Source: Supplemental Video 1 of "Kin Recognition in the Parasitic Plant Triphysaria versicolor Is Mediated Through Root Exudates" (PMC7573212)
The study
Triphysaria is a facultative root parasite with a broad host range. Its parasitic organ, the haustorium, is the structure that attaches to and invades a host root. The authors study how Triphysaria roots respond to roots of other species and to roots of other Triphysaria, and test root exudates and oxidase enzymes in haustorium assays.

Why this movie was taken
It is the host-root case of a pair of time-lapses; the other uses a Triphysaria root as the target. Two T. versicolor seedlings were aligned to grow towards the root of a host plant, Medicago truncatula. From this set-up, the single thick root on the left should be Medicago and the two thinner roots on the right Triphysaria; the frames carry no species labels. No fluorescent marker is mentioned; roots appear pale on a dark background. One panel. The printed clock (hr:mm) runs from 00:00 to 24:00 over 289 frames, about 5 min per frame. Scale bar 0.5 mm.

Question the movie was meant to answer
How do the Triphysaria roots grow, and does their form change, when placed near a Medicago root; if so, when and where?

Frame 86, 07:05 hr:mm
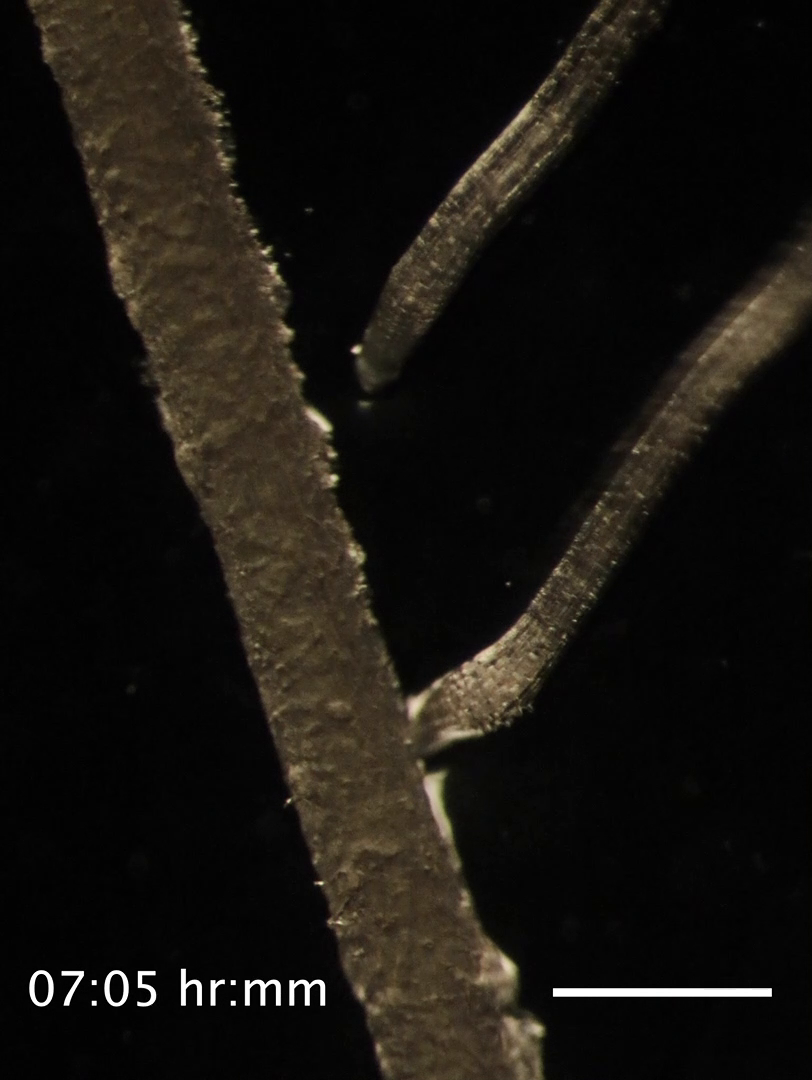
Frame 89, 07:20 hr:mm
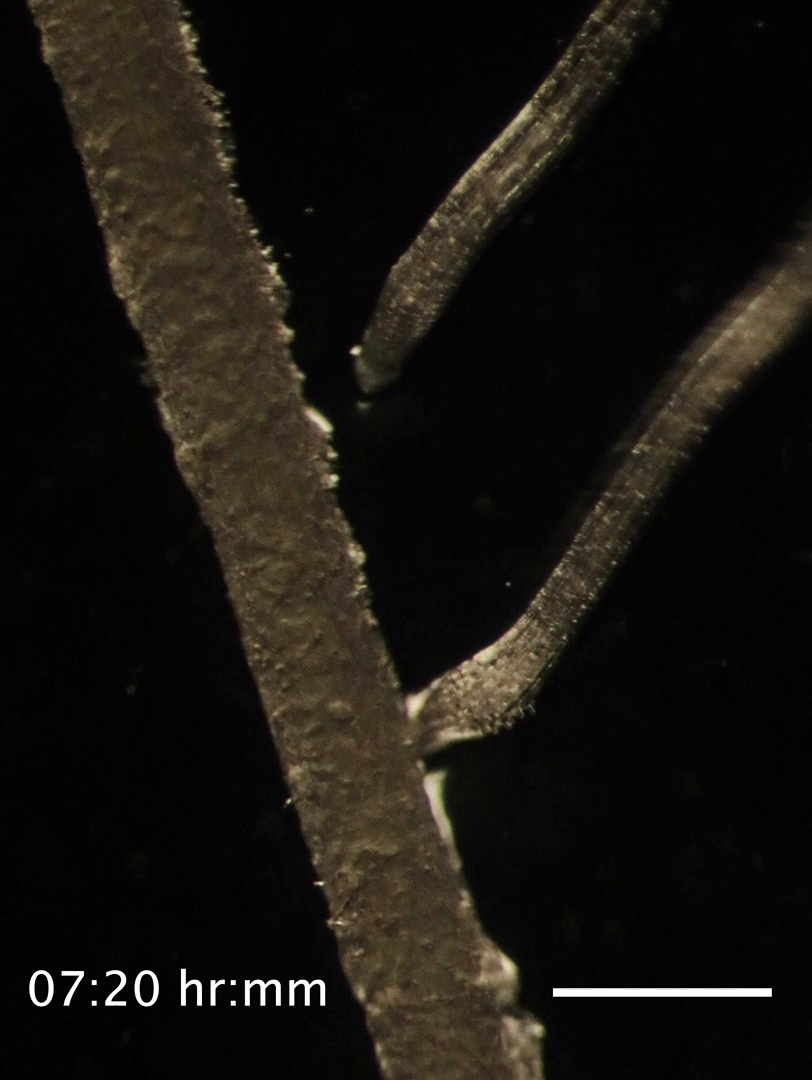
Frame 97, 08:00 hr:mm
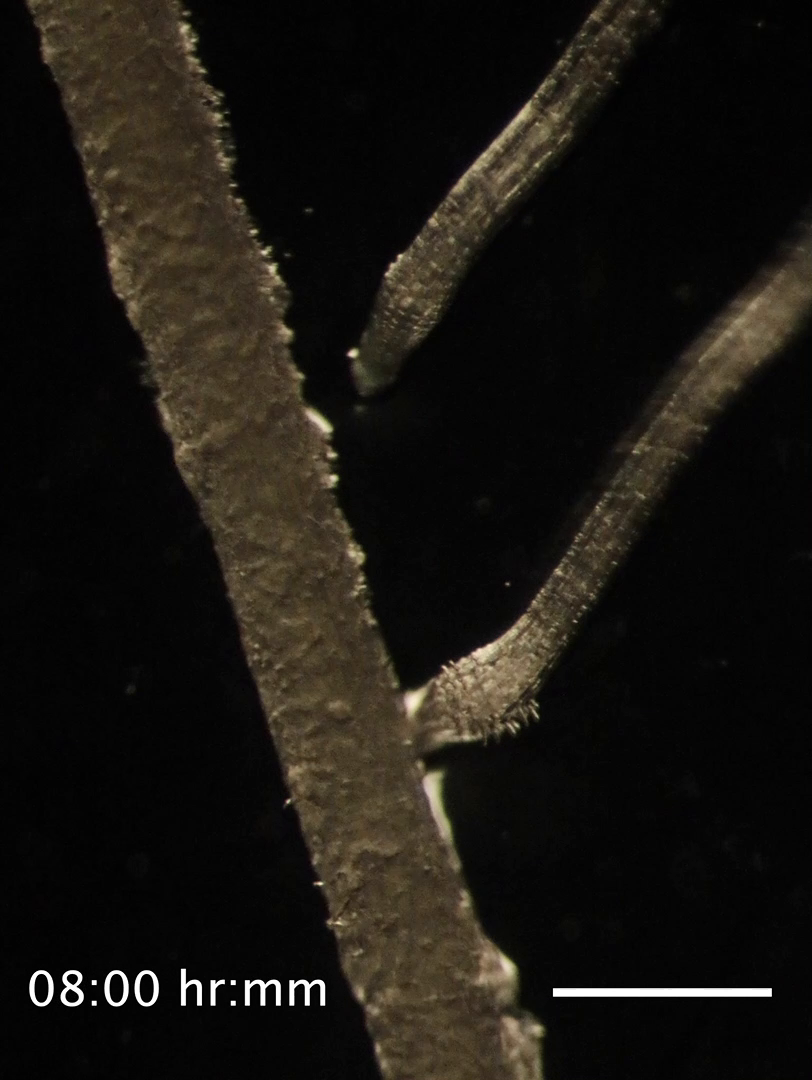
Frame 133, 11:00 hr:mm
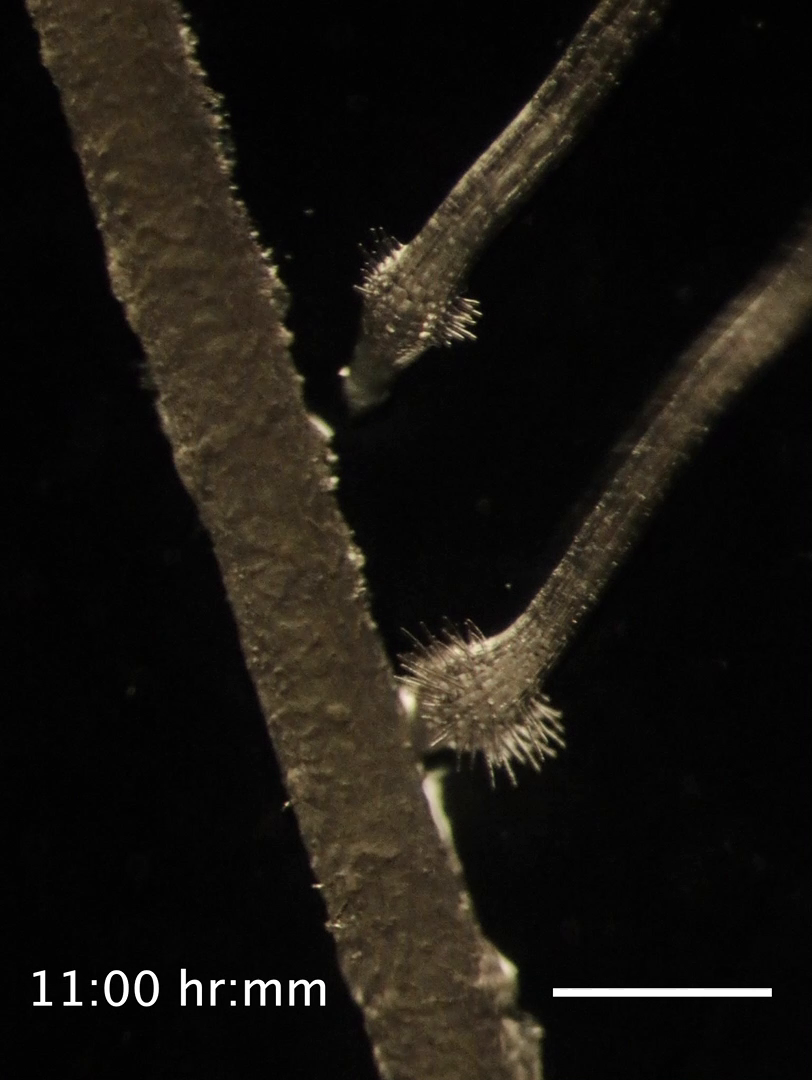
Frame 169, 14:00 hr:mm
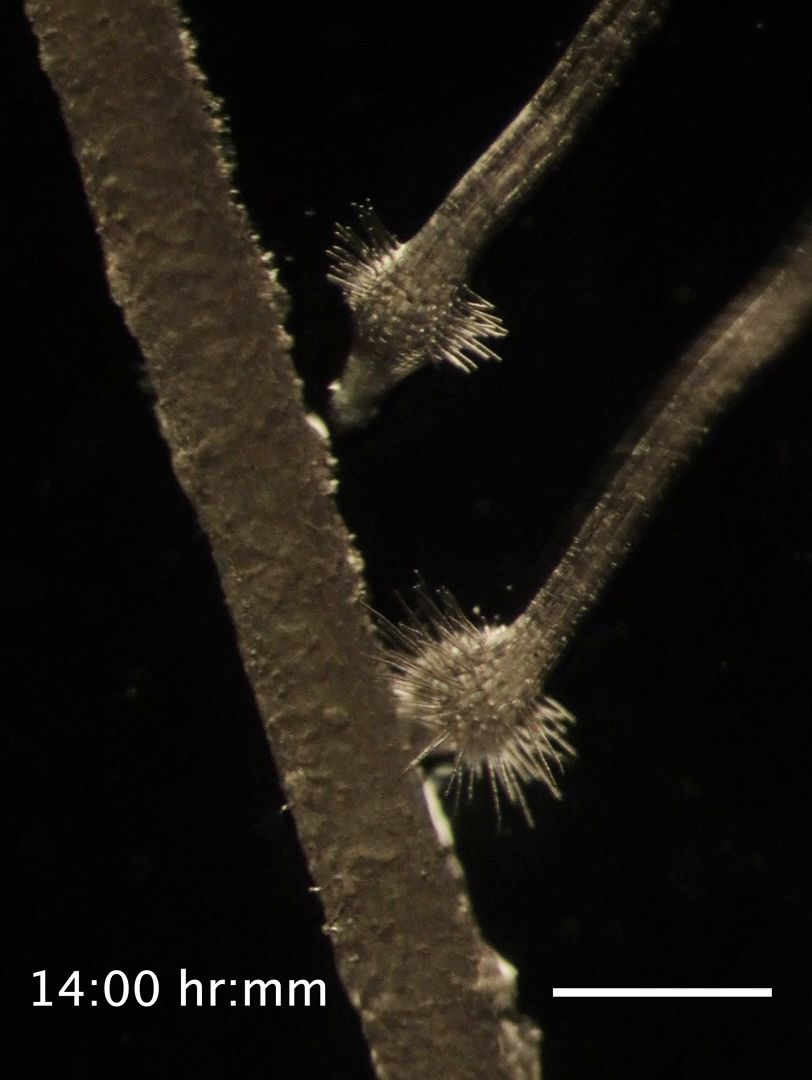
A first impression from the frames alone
Swelling and hairs form about seven hours before contact while the tip keeps creeping forward. Seen: the subapical zone widens from about 07:00 and bears hairs by 08:30 to 09:00. The bare end keeps advancing and appears joined to the host only at about 16:00 to 16:30. The hair ring stays almost fixed, so the added length lies between ring and tip. Known: haustorium formation in this family is usually described with a temporary stop in root elongation. Inference: radial expansion and apical elongation can run side by side in adjacent zones, so the programme need not shut the root tip down. A signal that works across the gap is likely.

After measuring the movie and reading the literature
Parasite root keeps elongating while its haustorium swells
In the one parasitic root where it could be measured, the hairy attachment organ began to form about 0.1 mm from the host root, and for the next seven to eight hours the tip kept growing slowly towards the host, with new length added in the short stretch between the swelling and the tip.

First, what is missing. The effect is measured in one root (1 of 1 measurable; the other host-facing root met the host before swelling and was not tracked). No side view, cell-cycle marker or barrier experiment exists, so meristem activity, cause of the slowing and the nature of the signal are untested.

What is seen holds up. Measured against debris that shares the field drift, the zone behind the tip widens from 6.5-7 h and reaches 168-191 µm by 9-9.5 h, while the shank stays at 120-124 µm. Hair stubs show at 8-8.5 h. The projected gap is still over 100 µm at 7 h. The apex meets the host edge near 14.5-15 h, and the bright bridge the first reader used closes near 16.2-16.5 h. Swelling leads projected contact by 7.5-8 h.

The tip moves forward in 17 of 17 hourly bins, at 9 µm/h or more. Between frames 71 and 193, 14 of 16 accepted marks, all on the shank and proximal swelling, stay within 12 µm; the two at the tip move 133-136 µm. Local speed rises from near zero to 8-11 µm/h between about 130 and 210 µm. So length is added between ring and cap, and the reader's refutation test fails.

Several measurements narrow the claim. The zones overlap: hairs later form where cells were moving at 2-7 µm/h, and the growing zone shifts tipward. The tip slowed to 9 µm/h by 4-5 h and then partly recovered, so a transient slowing did occur. The kin-facing upper root also slowed, from 34 to 21-29 µm/h, and widened slightly, without a host or hairs; slowing cannot be assigned to the host. Apparent cap length rises after 13 h, so some tilt late on is possible.

The likely biology is ordinary root zonation with haustorial development laid over it: cells leaving the elongation zone swell and make hairs while younger cells still lengthen. This is inference.

Most of it is known. The paper states that haustoria can form without touching and credits host chemicals; Figure 1A shows the gap at 12 h and Supplemental Figure 1 a smooth root beyond the ring. The nearest paper opened, a review, says lateral haustoria permit continuous root growth, while an older Triphysaria paper lists temporary cessation. What is left as new is a timed and located elongation record in one root showing slowing without an hourly stop.

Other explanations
(a) Drift or whole-root sliding: excluded; debris-corrected and 14 marks on the same root are fixed. <2%.
(b) Tilt of the tip back into the image plane: for, apparent cap length rises to 76-85 µm at 13-15 h, and there is no side view; against, it is 64-69 µm through 3-12 h while most of the lengthening occurs, and local speed changes smoothly. About 8% as the main cause; some contribution after 13 h is possible.
(c) Passive extrusion of the neck by radial swelling: for, the neck thins from 115 to 90 µm; against, the tip already moved at 9-13 µm/h before widening. About 8%.
(d) Hidden earlier contact or a liquid film: reflections at the tip and host edge suggest fluid or dented gel. Solid contact before 7 h is about 3% with a gap over 100 µm; diffusion through a film is open.
(e) Trigger follows the lower root's host contact at 3-4 h instead of arriving directly across this gap: cannot be separated; 10-15%.
(f) A stop shorter than one hour: not tested; only hourly bins were computed.

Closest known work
Nearest: PMC10752351 (opened at passages), a review: lateral haustoria emerge at the elongation zone, 'permitting continuous root growth' and several haustoria. Same idea. Left as new: only the hour-by-hour rate and position of elongation in one pre-contact root.
PMC1325228 (opened): Triphysaria early haustorium described with 'temporary cessation in root elongation', swelling and hairs. Same genus; here slowing and partial recovery, with no hourly stop.
PMC7573212 (source, opened): haustoria without touching; no elongation data in passages read.
PMC6078332 (opened): P. japonicum haustorium live imaging, set up in contact with the host; the distance from meristem to haustorium gradually increases.
PMC3185032 (opened): DMBQ swelling just behind the root tip with a cell-cycle reporter; no growth rate seen.
PMC6726735 (opened): radicle growth arrest in holoparasites.
PMC9142502 (opened): perception of a nearby host precedes swelling.
PMC3599707 (opened) and PMC6048883 (opened): nothing on this point in the search.
PMC7608805 could not be opened; older primary papers were not available.

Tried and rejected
First template track of the tip particle slipped about 8 px; replaced by a blob centroid. Host phase correlation failed in the lower window once the lower root arrived. Widths after about 9.5 h include hairs. Gap segmentation is threshold dependent after 14 h (joined or 80 µm at 15 h), so contact was read from crops. Kin lower-root speeds (66, 61, 35 µm/h before meeting the target; 26-63 µm/h after passing) span a crossing and were not used for comparison. Not run: tracking of the lower root, sub-hour speed bins. Cannot be run here: side view, cell-cycle reporter, permeable barrier.

